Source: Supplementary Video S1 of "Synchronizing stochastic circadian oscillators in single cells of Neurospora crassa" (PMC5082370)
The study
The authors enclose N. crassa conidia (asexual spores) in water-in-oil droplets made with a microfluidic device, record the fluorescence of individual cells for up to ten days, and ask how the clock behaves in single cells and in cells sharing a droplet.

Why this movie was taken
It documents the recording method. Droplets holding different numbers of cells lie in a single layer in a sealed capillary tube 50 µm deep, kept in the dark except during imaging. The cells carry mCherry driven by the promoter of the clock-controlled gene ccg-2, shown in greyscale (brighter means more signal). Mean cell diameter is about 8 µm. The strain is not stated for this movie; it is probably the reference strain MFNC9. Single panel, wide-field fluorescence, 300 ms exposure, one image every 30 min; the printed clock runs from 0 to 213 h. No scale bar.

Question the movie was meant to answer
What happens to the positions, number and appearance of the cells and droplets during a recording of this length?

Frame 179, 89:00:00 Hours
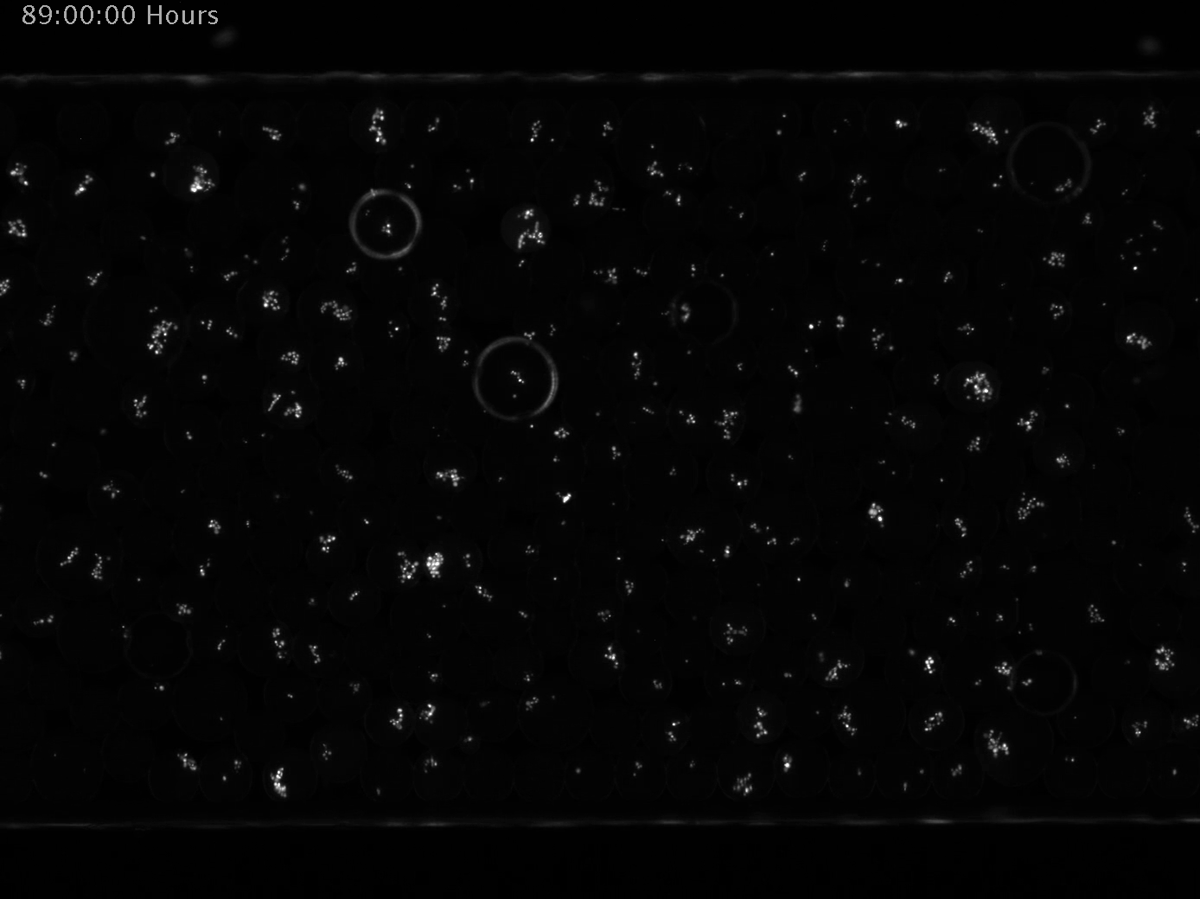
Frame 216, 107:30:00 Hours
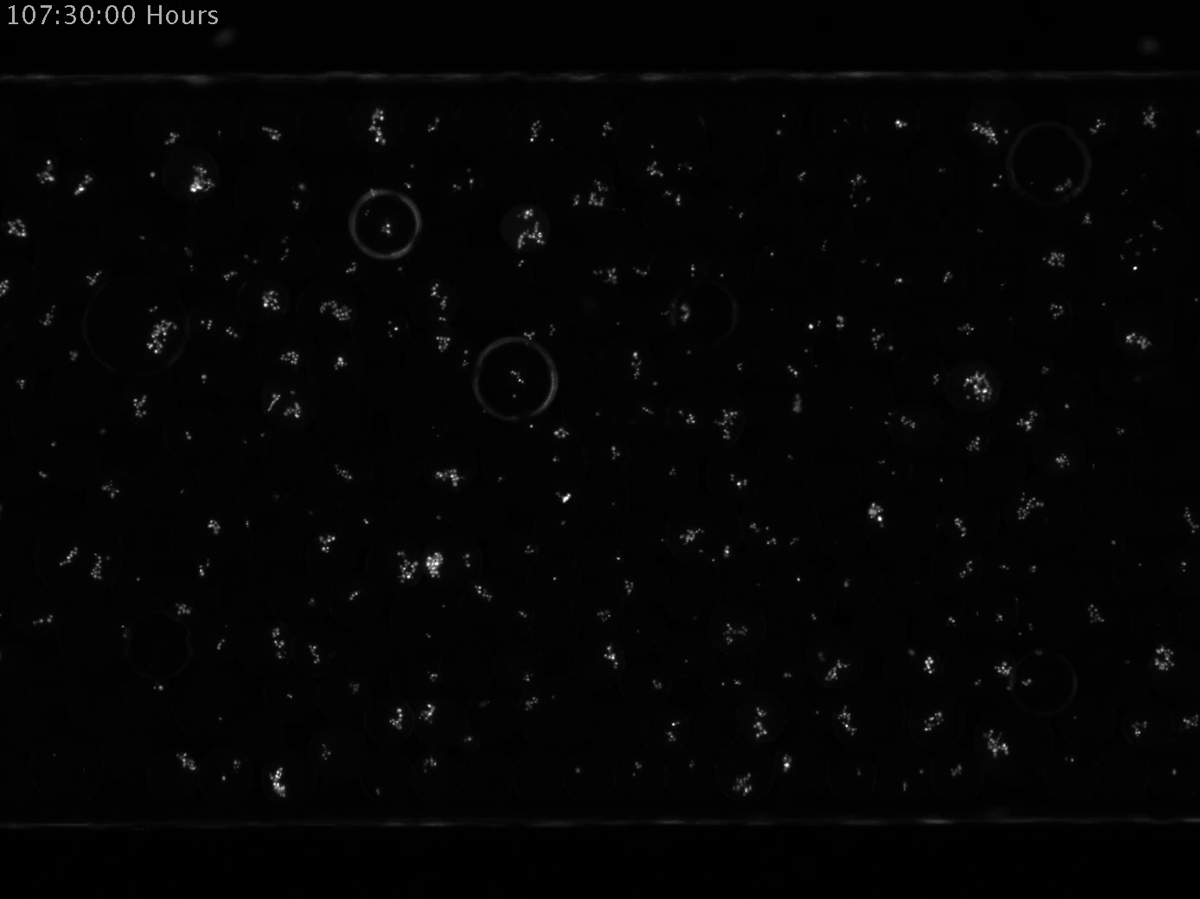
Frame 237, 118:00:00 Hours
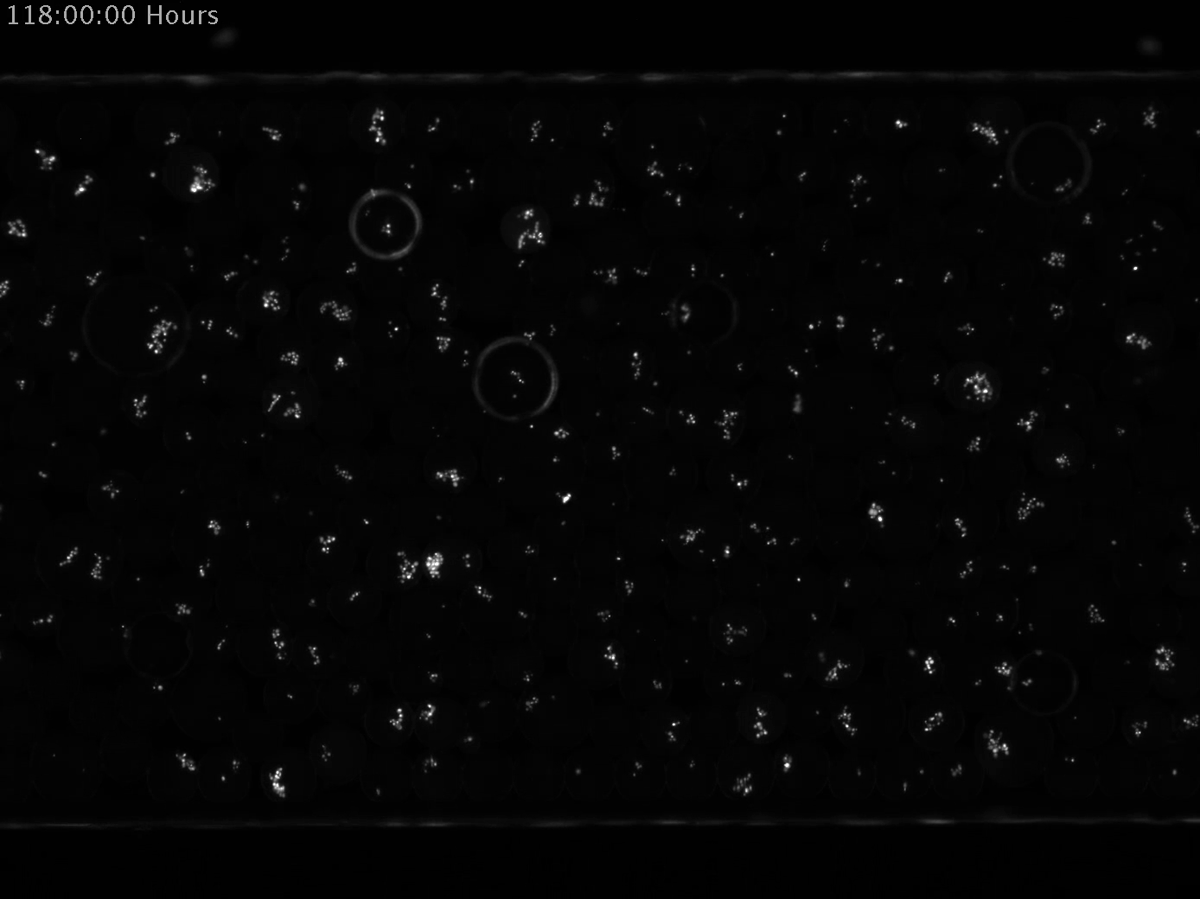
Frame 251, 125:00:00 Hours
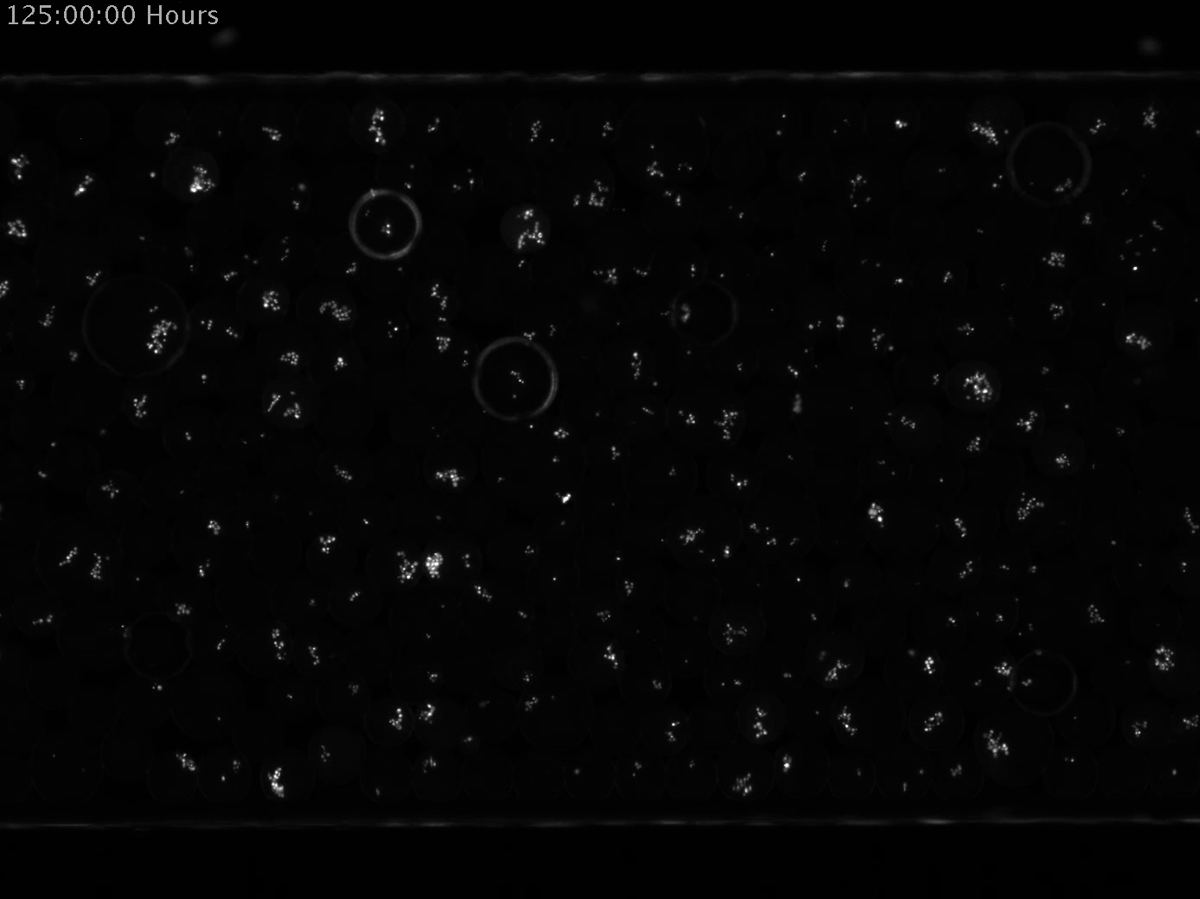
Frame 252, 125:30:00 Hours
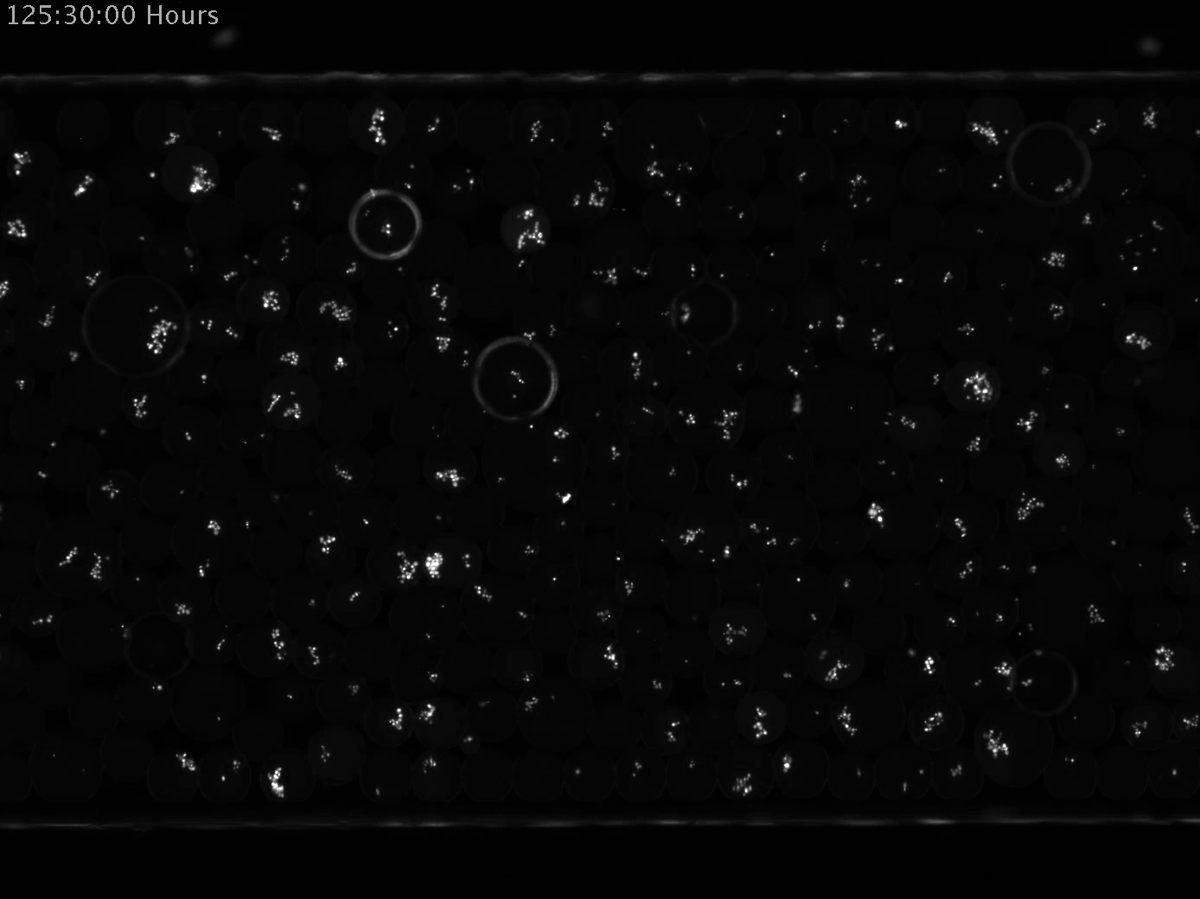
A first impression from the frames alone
One clump circles in its droplet for over 120 h, always in the same direction, while neighbouring clumps stay put. Seen: the clump goes up, inward, down and outward again and again, with no reversal. Lap times run from about 6.5 to 12 h, with a near stall at 151-154 h and slowing after 209.5 h. In the stretch followed closely (100-124 h) it turned once on itself per lap. Conidia have no flagella, and so variable a lap does not fit a clock near 22 h. Inference: the droplet or its interface rotates under a sustained local torque. This could come from oil seeping through a gap opened by the 73.5 h repacking, from uneven interfacial tension, or from solute released by cells on one side. A steady drive acting on one droplet among many neighbours is not explained by the background.

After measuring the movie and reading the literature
One droplet slowly spins for five days
In a sealed tube of packed droplets, one droplet turned as a solid body about 12.5 times in one direction over 124 hours, carrying its clump of fungal spores, while no other clump we could follow kept turning; what drives it is unknown, though contact with neighbouring droplets seems to slow it.

What turns this droplet could not be tested: the movie has no tracers, no dead cells and no companion movie. What it does was measured, in one droplet.

After the droplets repacked at 73.5 h, a droplet carrying a clump of conidia came into view at the left edge. From about 88 h the clump goes round and round inside it: 12.55 turns in 124 h, clockwise in the image, with 0 of 248 half-hour steps backward by more than 1 degree. Laps last 6.1 to 12.4 h.

The clump does not slide or roll. Its own orientation turns 12.53 times, with slope 1.0002 against the orbit, and faint debris on the rim keeps its place relative to the clump. The droplet turns as one body, surface included.

It is the only one found. Of 135 clumps tracked, 123 with a shape that could show rotation, one keeps turning. A stricter test confirmed unchanged orientation in only 68 of the 123; of the 54 other failures, 15 were viewed and none turns repeatedly.

Contact with neighbours seems to matter. Even with stops removed, the clump is slowest where it faces the lower neighbour (relative speed 0.71, elsewhere 0.94-1.17). The rotation stops completely three times. One stop, at 152-153.5 h, ends as the droplet and its lower neighbour shift, and the droplet then runs faster. But the other two show no such release, turning began some 14 h after the first repacking, other movements in the field do not match the stops, and no slowing is seen toward the right neighbour. So packing as the switch rests on one event.

The rim moves about 6 nm/s. Chance rotation would give 1-2 radians, not 79 (capillary width assumed 1 mm), so some small steady push exists. Oil creep or an uneven interface is the likeliest, by inference. A push from the cells is not excluded. Speed does not follow field brightness, and a 21 h component is no stronger than one at 32 h.

The paper calls the droplets very stable; none of its eight figures nor Fig. S5 plots position or angle, and the pair distances it does plot would not change under rigid rotation. The nearest work opened shows cells orbiting in flowing droplets; bacteria can also turn droplets. What is left is a slow, one-way case in a sealed emulsion: real, but a single case, with little biology. Beads in oil and droplets, and killed conidia, would settle it.

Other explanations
1. Cell-driven torque (off-centre clump releasing solute, giving an interfacial gradient). For: the clump is off-centre near the interface; not excluded by any control. Against: 1 of 135 clumps keeps turning, with 52 clumps of at least 300 px among the 123 informative; a source fixed to the clump has no evident handedness (inference). How many other clumps are equally off-centre was not measured. About 15%.
2. Swimming or growth. Conidia lack flagella (established); shape is kept (median registration 0.98). Under 1%.
3. Clump sliding or rolling in a still droplet. Against: slope 1.0002 and co-rotating rim debris. About 4%.
4. Brownian rotation. Against: 0 of 248 backward steps, 79 rad against 1-2 rad. Under 1%.
5. Circadian or daily-temperature drive. R2 0.16 at 21 h against 0.17 at 32 h; speed against field brightness r = -0.08, shift p = 0.75. Possible weak modulation; about 5% as main cause.
6. Tracking, drift or video artefact. Against: plain in raw frames beside still clumps. Under 1%.
7. Gear-like drive by a turning neighbour. Visible neighbour clumps do not turn; cell-free droplets and one cut by the left edge cannot be checked. About 10%.

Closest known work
Nearest: PMC8304737 (opened): a cell in a flowing water-in-oil droplet orbits and spins because outer flow is coupled through the interface. Same: clump orbits and spins inside a droplet. Differs: imposed mm/s flow and elliptical vortex orbits. Left as new: rigid, one-way turning of one droplet at about 10 h per turn in a sealed, nominally still emulsion, with complete arrests.
PMC6841940 (opened): magnetotactic bacteria in droplets form a rotary motor exerting torque on the oil. Same: one-way, solid-like rotation. Differs: motile cells, magnetic field, about 0.1 rad/s against about 1.8e-4 rad/s.
PMC13734601 (opened): untrapped droplets drift in long imaging. Same: unwanted motion in incubation. Differs: translation; no rotation in passages read.
PMC8708173 (abstract only): magnetically driven inner droplet rotation.
PMC5082370 (source, opened): no report.

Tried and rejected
A fit with one fixed centre gave false reversals near 206-209 h, caused by the droplet shifting. Automatic centre finding failed before frame 233 and gave false reversals; corrected in a check. The rotation tracker gave one false positive. The strict template test failed for 55 of 123 clumps including the rotator, so it cannot alone show that the others are still; 15 were checked by eye. Slowing at the right-hand contact, suggested with arrests included, vanished when arrests were removed. My earlier statement that many other clumps are as off-centre was not measured and is withdrawn; the claim that rotation stops and restarts with packing is narrowed to 1 of 3 arrests. Brightness correlation: none. 21 h modulation: not separable. Correlating the left-edge strip before 73.5 h was uninformative.

